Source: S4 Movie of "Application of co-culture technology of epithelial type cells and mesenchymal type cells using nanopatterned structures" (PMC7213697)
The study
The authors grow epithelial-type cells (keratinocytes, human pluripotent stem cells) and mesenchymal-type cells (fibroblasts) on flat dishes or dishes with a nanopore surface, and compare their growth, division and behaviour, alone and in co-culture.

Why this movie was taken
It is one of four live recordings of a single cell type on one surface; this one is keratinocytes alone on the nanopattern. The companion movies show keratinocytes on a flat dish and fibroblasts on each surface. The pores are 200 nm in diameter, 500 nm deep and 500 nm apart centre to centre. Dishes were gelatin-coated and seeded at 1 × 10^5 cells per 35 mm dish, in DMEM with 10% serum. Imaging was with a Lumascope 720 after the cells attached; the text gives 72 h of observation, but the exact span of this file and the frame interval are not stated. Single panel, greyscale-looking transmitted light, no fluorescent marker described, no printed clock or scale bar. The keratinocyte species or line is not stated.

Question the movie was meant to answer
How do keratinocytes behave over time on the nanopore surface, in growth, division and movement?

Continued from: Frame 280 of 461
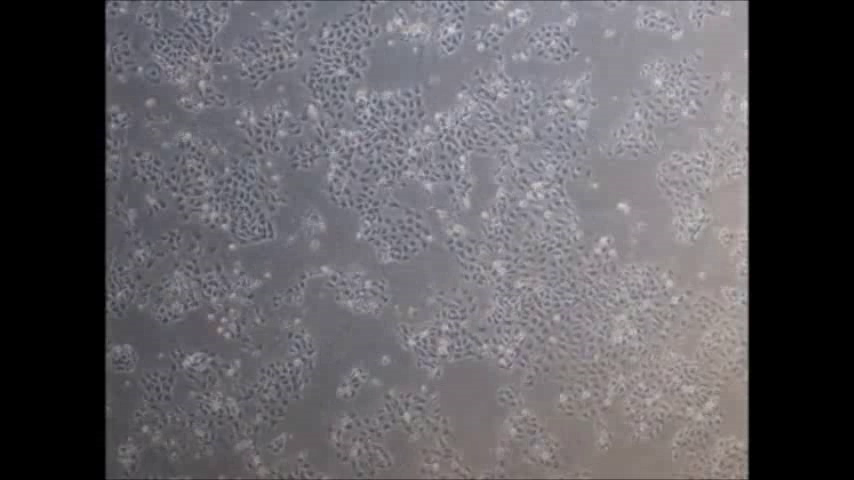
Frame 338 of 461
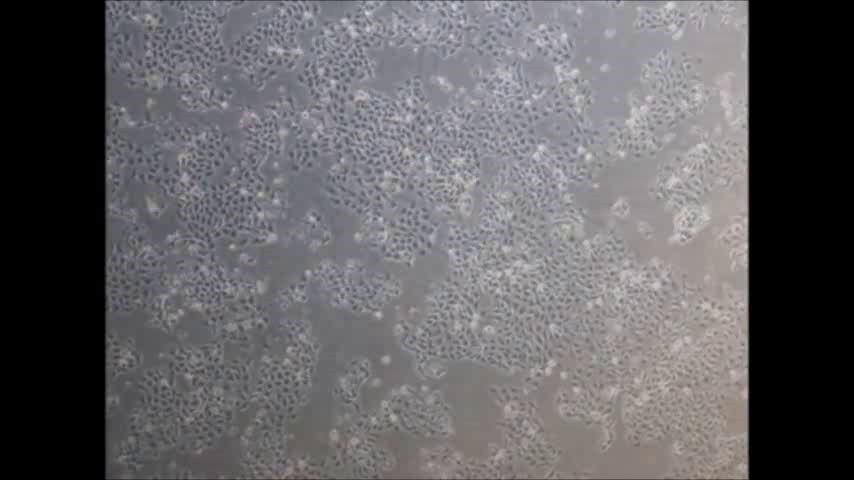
The keratinocytes are closing gaps inside the sheet, turning much of the centre into continuous epithelium. The slit beneath the arch narrowed gradually from its sides and survives only as a thin remnant, and the pocket to its left shrank to small openings. Cells crawling in from both sides, then joining through cadherin contacts, would explain this. Dark nuclear spots are packed closely across a larger covered area, and their count has risen by about a quarter, which strengthens the case for proliferation, although no division can be followed.

Along its lower margin, the sheet replaced a ragged edge with a smooth, inward-curving border, probably because linked actomyosin tension now runs through many edge cells. The bright cluster at its right margin disappeared as flat cells filled that area, so some probably re-spread, though others may have detached. The bright pair in the gap became a small, flatter group, making death of both cells less likely.

On the far right, an island's lower end instead contracted into a bright knot and nearly separated, so detachment still competes with spreading at exposed edges.

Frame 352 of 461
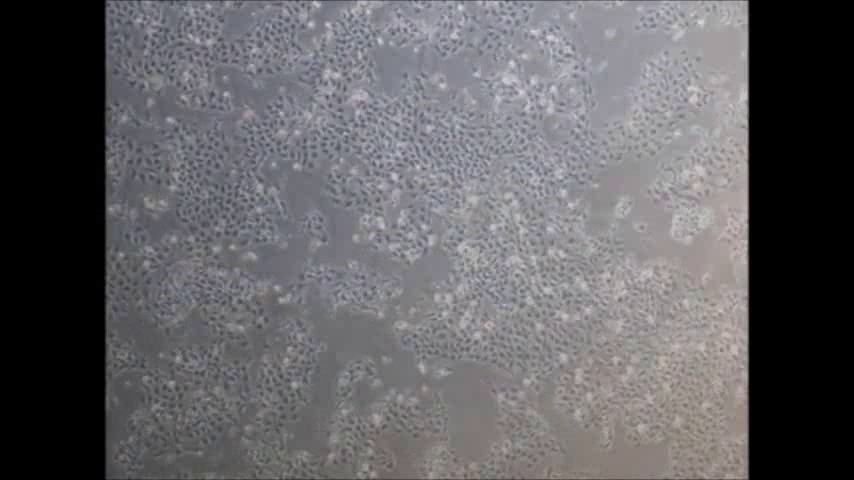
The keratinocyte sheet is now taking in islands at its right margin and sealing more of its internal slits. The upper-right island spread toward the sheet until its flat cells met the sheet's edge, dividing the open channel there. The slit remnant right of centre filled with cells, while in the lower right the cleft beside the tapered tail closed only at its top. Crawling followed by new cadherin contacts explains these closures, though sealed junctions cannot be confirmed.

The bright knot on the far right re-spread late in the interval into a broader, rounded group, so its earlier contraction was reversible rather than the start of complete detachment. In the lower middle, a small group broadened and joined its neighbours into an arch.

Contraction also reappears inside the sheet. Near its upper edge, crowded flat cells drew up into thick, bright ridges beside a small new opening, and bright cells gathered on the left of the broad island, so tension can still pull a joined epithelium apart locally. Single bright, rounded cells are scattered elsewhere at about the same number as before. Some among flat neighbours are probably mitotic, but extruded or dying cells would look similar, and no daughters can be followed.

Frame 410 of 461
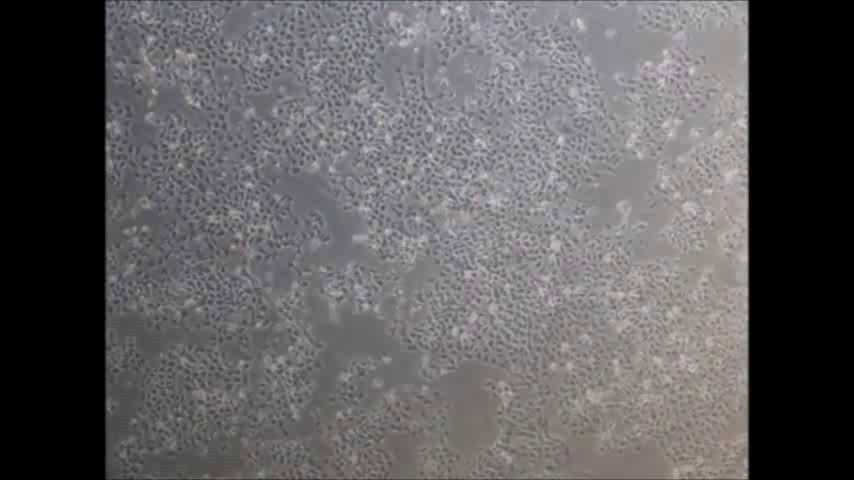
The keratinocytes continue joining into one epithelium, but closure is uneven and some exposed edges pull back. In the lower right, cells from both sides gradually zipped up the cleft between the arch's right leg and the main sheet, first at its top and last as a curved slit, and the packing there is now nearly continuous, as expected from crawling followed by new cadherin contacts. Nearby, the large bare gap keeps its smooth, curved upper border and shrinks by only about a tenth, while the channel at the right loses roughly a quarter of its bare area. Contractile tension along the smooth edge may balance crawling there. In other keratinocyte sheets, gaps over non-adhesive substrate close only by actomyosin cables and slowly (PMC4309897), so a poorly adhesive patch is another possibility.

Left of centre, a small isolated group was absorbed into the left part of the sheet, while the clump in the right channel drew out toward the sheet below.

At the upper left, late in the interval, bright thick clumps gathered beside a strip of substrate that had nearly closed and opened again, suggesting contraction or partial detachment. Densely packed nuclear spots over a broad area support proliferation, but no division can be followed.

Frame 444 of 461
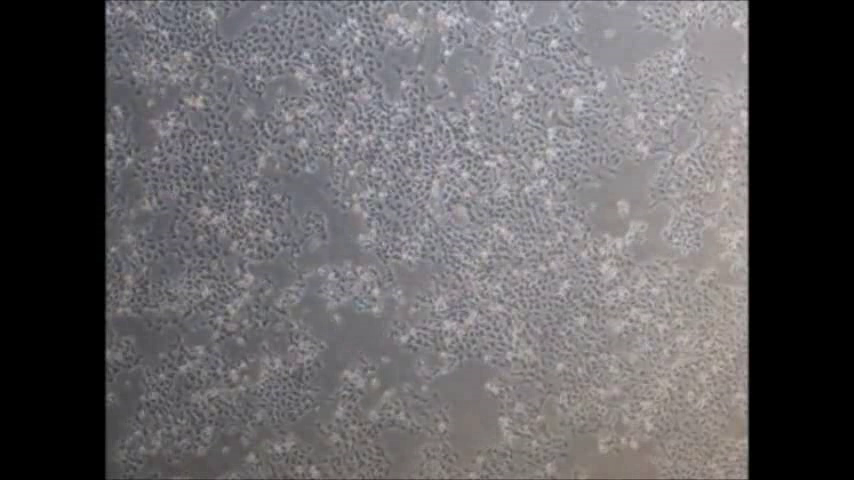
The keratinocyte sheet is now mainly remodelling in place. Its centre stays continuous and tightly packed, the large bare gaps hardly close, and the number of countable nuclear spots has almost stopped rising. In the lower middle, the gap's curved upper border holds its position, supporting a balance between edge tension and crawling, although crowding or a weak foothold could also limit advance. In other confluent keratinocyte cultures, actomyosin tension on E-cadherin contacts slows proliferation (PMC5390311), which could contribute here.

At the upper left, several thick, bright clumps broke up into flatter cells with distinct nuclear spots, so much of that earlier contraction was reversible, but a clump beside the bare strip stays thick. In the right channel, the clump that had drawn out toward the sheet lost its link and rounded into an isolated knot, so its reach did not become a bridge.

The newest change is inside the sheet: bright, rounded cells increase by nearly a fifth, mostly in the second half of the interval. Mitotic rounding would do this, but so would extrusion, death or piling up in a crowded epithelium, and with nuclear spots barely rising, division alone is not a convincing explanation. No daughters can be followed.

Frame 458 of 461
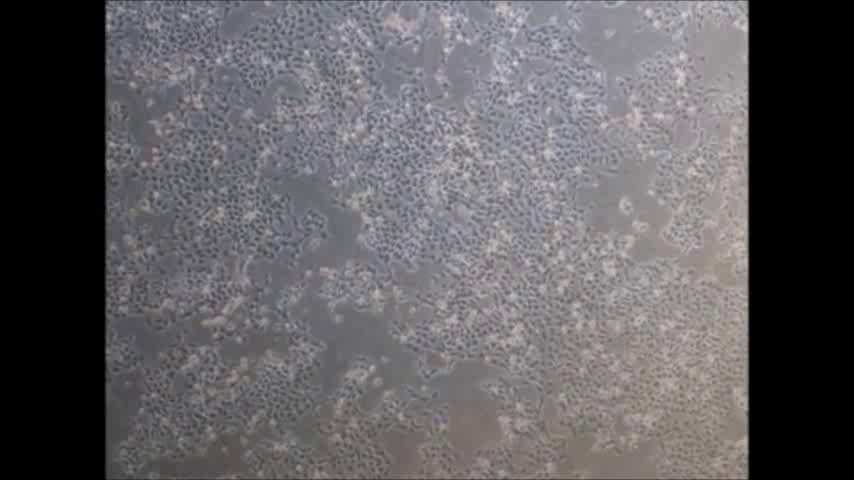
The keratinocyte sheet is close to a standstill in area, with its exposed edges still contracting and re-spreading locally. In the right channel, the projection from the lower sheet lost its stalk within a few frames early in the interval, leaving its tip as a small bright knot on bare substrate. Actomyosin pull probably broke a thin link, though heavy compression blurs the moment itself. The isolated knot nearby opened into a ring of cells around a darker centre, suggesting partial re-spreading rather than permanent loss of adhesion. Neither group bridged the channel.

The large lower-middle gap keeps its smooth upper border, so the sheet still does not advance there. On the left, bright cells have gathered into short, thick groups beside a gap, as expected from local contraction or detachment. Bright, rounded cells have become still more numerous across the sheet, by nearly another fifth, while countable nuclear spots do not rise, so crowding may now be lifting, extruding or stacking cells as much as dividing them.

Near the end of the movie, keratinocytes have built a broad, densely packed but incomplete epithelium on the nanopores. The flat-dish companion also ends as a dense sheet with smooth-edged gaps, so the pores are not required for this incomplete closure.

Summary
Keratinocytes form an epithelium by gripping the substrate through integrins and each other through cadherin junctions, while actomyosin pulls on both. Times are frame numbers because the interval is not stated, and about a third of frames repeat the one before. At frame 1, small islands and round cells lay on mostly bare, gelatin-coated nanopores. By frame 114, islands had grown mainly by touching, fusing and sending chains of cells across gaps. Links could fail: the L-shaped band formed by frame 140 parted at its elbow by about 149 and rejoined around 170. Several thick, bright groups contracted and then flattened again, so contraction was often reversible. By frame 186 many islands had become larger patches, and by frames 245–280 a connected but gappy sheet filled the centre. Internal gaps went on closing to about frame 410, after which covered area and countable nuclear spots levelled off while bright, rounded cells increased. At frame 458 the sheet was dense, with smooth-edged gaps and some retracting edges. Fusion and spreading explain much of the early growth, but the roughly fourfold rise in countable nuclear spots probably required division.

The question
The movie answers the question for attachment, spreading and movement, and partly for division. Keratinocytes on the nanopores move mostly as cohesive groups, with fusion, splitting and reversible contraction, and build a broad epithelium: textured, cell-covered area (including bright halos) rises from about 45% to 90% of the central field. Division is strongly suggested by one isolated cell in the lower middle: it rounded up near frame 80, showed at least two nuclear spots by 114, and became an island of about six by 279 with no neighbour visibly joining. Cytokinesis itself was not resolved, so there is no division rate, and immigration from outside the field could add cells elsewhere. The flat-dish companion starts denser, is obscured for much of its second half, and ends with similar coverage, a similar spot count and similar gaps. The pores therefore do not prevent keratinocyte growth, but one field per surface with unequal starting density cannot show a small effect either way.

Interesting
1. Some gaps persist while the sheet around them becomes crowded. The lower-middle gap lost only about a tenth of its area from frame 338 to 458, while the right channel lost nearly half. The flat dish also keeps smooth-edged gaps, so the pores are not a necessary cause. A contractile actin cable may balance crawling there, or adhesion may be locally poor; keratinocytes close non-adhesive gaps slowly by cables alone (PMC4309897). I am confident of the persistence, not the cause. Image actin and phospho-myosin, ablate the edge, and map gelatin.

2. Groups switch reversibly between thick and flat states, and junctions between joined islands can open and re-form. The L-shaped band parted and rejoined between frames 140 and 170, the far-right knot re-spread by frame 352, and much of the upper-left thickening flattened by about 440. Tension may periodically outweigh adhesion. I am fairly confident of the reversibility. Combine mild myosin inhibition with traction-force or adhesion imaging, comparing flat and porous surfaces.

3. Bright, rounded cells stay roughly steady in number through frame 410, then rise by about 40% by 458, just as nuclear spots stop increasing. They could be mitotic, but late crowding could also extrude, kill or stack cells, and tension at E-cadherin contacts slows division in confluent keratinocytes (PMC5390311). I am confident they increased, but unsure of their identity. Use a histone reporter with a caspase dye and faster, higher-magnification imaging.

